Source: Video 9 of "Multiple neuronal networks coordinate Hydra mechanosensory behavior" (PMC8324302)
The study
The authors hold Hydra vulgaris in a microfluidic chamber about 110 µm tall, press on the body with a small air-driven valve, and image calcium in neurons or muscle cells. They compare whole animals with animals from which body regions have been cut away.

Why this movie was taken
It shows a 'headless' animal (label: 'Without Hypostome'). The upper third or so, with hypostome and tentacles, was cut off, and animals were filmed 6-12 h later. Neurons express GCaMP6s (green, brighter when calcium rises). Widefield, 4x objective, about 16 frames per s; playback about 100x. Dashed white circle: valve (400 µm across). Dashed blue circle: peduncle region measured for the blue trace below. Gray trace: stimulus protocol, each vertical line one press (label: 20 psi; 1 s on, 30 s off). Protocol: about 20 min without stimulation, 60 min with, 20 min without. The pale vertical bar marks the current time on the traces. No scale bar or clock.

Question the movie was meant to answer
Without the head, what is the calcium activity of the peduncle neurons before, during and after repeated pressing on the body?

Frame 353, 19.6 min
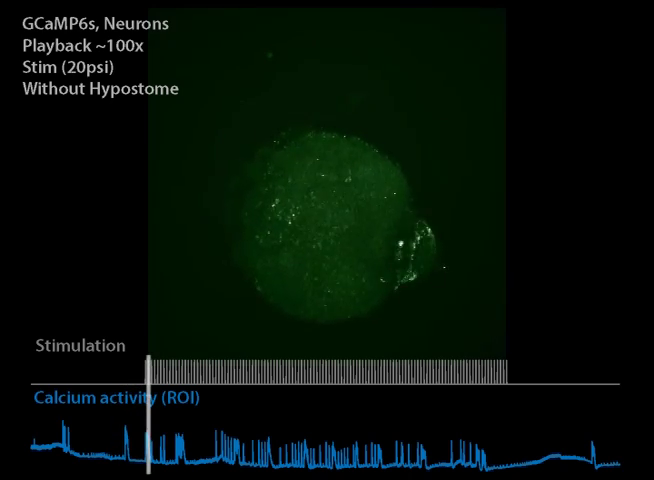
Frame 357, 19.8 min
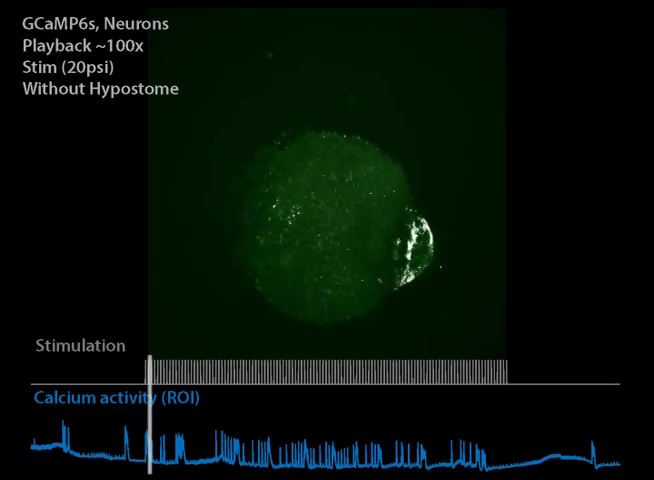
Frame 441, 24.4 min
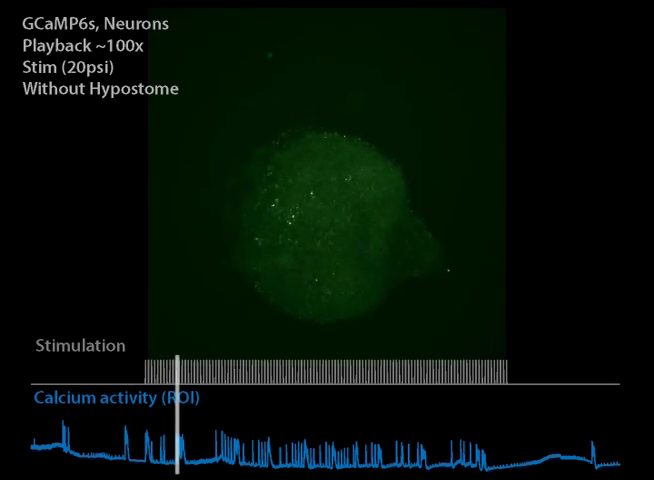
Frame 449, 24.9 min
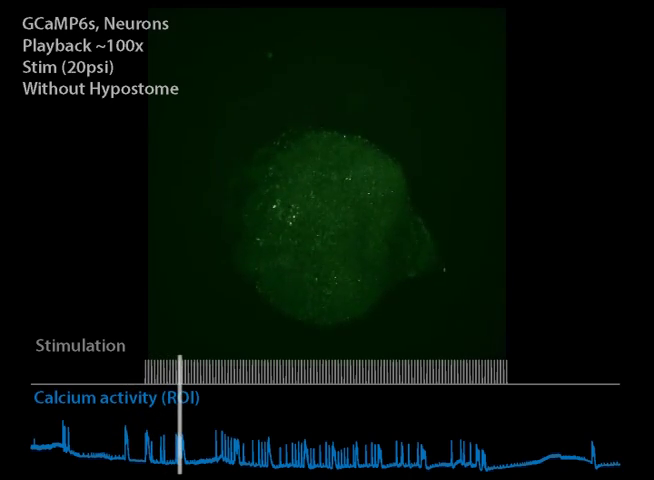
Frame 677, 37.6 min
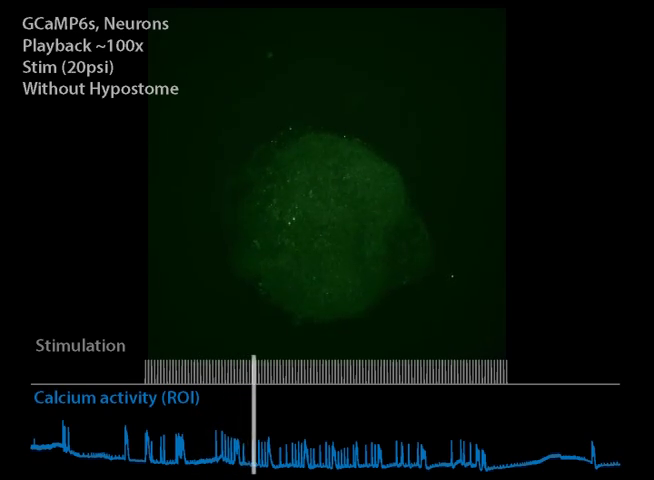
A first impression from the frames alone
Brief press-locked volleys and longer bursts coexist, with press failures after many long bursts. Seen: isolated flashes come within about six seconds of a press and clear in about ten seconds, with the valve visibly down in two lit frames (44.4 and 73.6 min). Longer flares recur every few minutes, and pressing is ignored after several of them (after 26.0, 40.4-41, 59.3 and 67.1 min). Inference: touch may enter a contraction-burst pacemaker whose own burst leaves a refractory state, so an internal cycle gates the touch response. Single animal, and a long burst could itself be a summed touch response.

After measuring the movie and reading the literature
Does a burst make Hydra ignore touch?
In one headless Hydra brief touch-locked nerve flashes and longer bursts coexist, but the movie does not show that a burst makes it ignore touch; in the one uncut animal checked, the first press after a burst worked 7 of 25 times and a press after a brief flash 30 of 31 times.

Hydra's peduncle nerve ring fires with body contractions, as one pulse or as a long burst. The first reader saw both in a pressed headless animal and proposed that a burst leaves a refractory state that blocks touch. What would settle this, presses at set delays after bursts with tissue displacement measured, was not done; the test available in this movie came out negative.

The coexistence is real. Eight valve-down frames fix a 31.19 s press clock. Of 23 single-frame flashes, 22 fall within 7 s of a press; 12 episodes last longer, one of them weak and not scored as a burst. Bursts also occur without pressing: 12 of 13 episodes in unpressed headless Video 8 are multi-frame. The paper already reports that stimulated activity is mostly single pulses and spontaneous activity mostly bursts.

The refractory state is not shown in this animal. Long silences follow some bursts, but hits follow others at once: 6/20 in the first two presses after a burst against 32/78 otherwise, p = 0.45; automated p = 0.63. Waits to the next hit are longer after bursts (p = 0.01-0.02), but slow drift in excitability would do the same.

The whole animal, Video 3, differs. The first press after a burst succeeds 7/25 times, the next 13/18, and a press after an isolated flash 30/31; dropping presses within 5 s of burst end leaves 3/13 against 30/31, and automated scoring agrees. Against it: this is 1 of 4 pressed movies; success does not rise with delay within the first interval; frames alone cannot decide; scoring was not blind and used 10 s pixels. Bursts there nearly always open on a press (24 of 25 in my lists), so touch may start the burst rather than meet an independent cycle. A contracted body may also couple to the valve differently. Cause is untested.

The paper averages over all presses and reports no habituation or entrainment; I found no analysis by time since the last burst in what I read. Searches found none, but the classical Hydra electrophysiology was out of reach and may contain it.

Next: score the deposited 16 Hz traces blind, for all whole and headless animals, as response against time since burst end and since single pulse.

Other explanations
1. Slow excitability drift (about 45% for Video 9). For: hit after hit 0.50, hit after miss 0.34; silences of 4-10 presses outlast the one-to-two-press window in Video 3. Against: several silences begin at burst ends.
2. Burst started by touch rather than by an internal cycle (about 40% as a contributor). For: in my hand lists the press just before the burst's lit presses was a hit in 24 of 25 cases in Video 3 and 9 of 10 in Video 9 (lists; a burst starting on a press would itself count as the hit). Against: bursts without pressing and a burst near 55.2 min starting 17-30 s after a press.
3. Mechanical coupling: the body is contracted after a burst and the valve may load it differently. Not measured; about 30% for Video 3.
4. Scoring bias: a hit at burst end merges into the burst. It survives the 5 s exclusion, but scoring was not blind.
5. Coarse trace: 3 px per press. Control phases score 0.29-0.37 against 0.42-0.44 on phase (Videos 9 and 3), so absolute hit rates are inflated. The frames-only test in Video 3 cannot decide: 1/7 and 3/7 hits at 20-40 and 40-60 s after a burst, but 0/1 and 1/1 after an isolated flash.

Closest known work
Nearest: PMC8324302 (source, opened): same two event types and touch response averaged over all presses. Left as new: the response conditioned on time since a burst, in one whole animal. PMC7452734 (opened, passages): contraction bursts as oscillatory activity, citing Passano and McCullough 1963/1964 on pacemakers; no touch-after-burst test in the passages read. PMC11452936 (opened, passages): peduncle ec5 neurons belong to the contraction-burst circuit; regeneration, not touch gating. PMC3882753 and PMC8144215 (search abstracts only): coordination and neuron subsets of spontaneous contraction. The 1960s-70s electrophysiology (Passano and McCullough; Rushforth) was not reachable and could already describe a post-burst refractory phase.

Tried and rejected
Refractoriness in the headless movie: hand, automated and after-flash comparisons, none significant. Clock from the overlay alone: replaced by valve-down frames. Frames-only conditioning in Video 3: too few frames, 2 post-flash cases. Video 7: burst detection unreliable on a ramping baseline. Video 13: on-phase press score 0.22 against 0.20-0.23 off phase, so no press response is detected there and its null carries little weight.

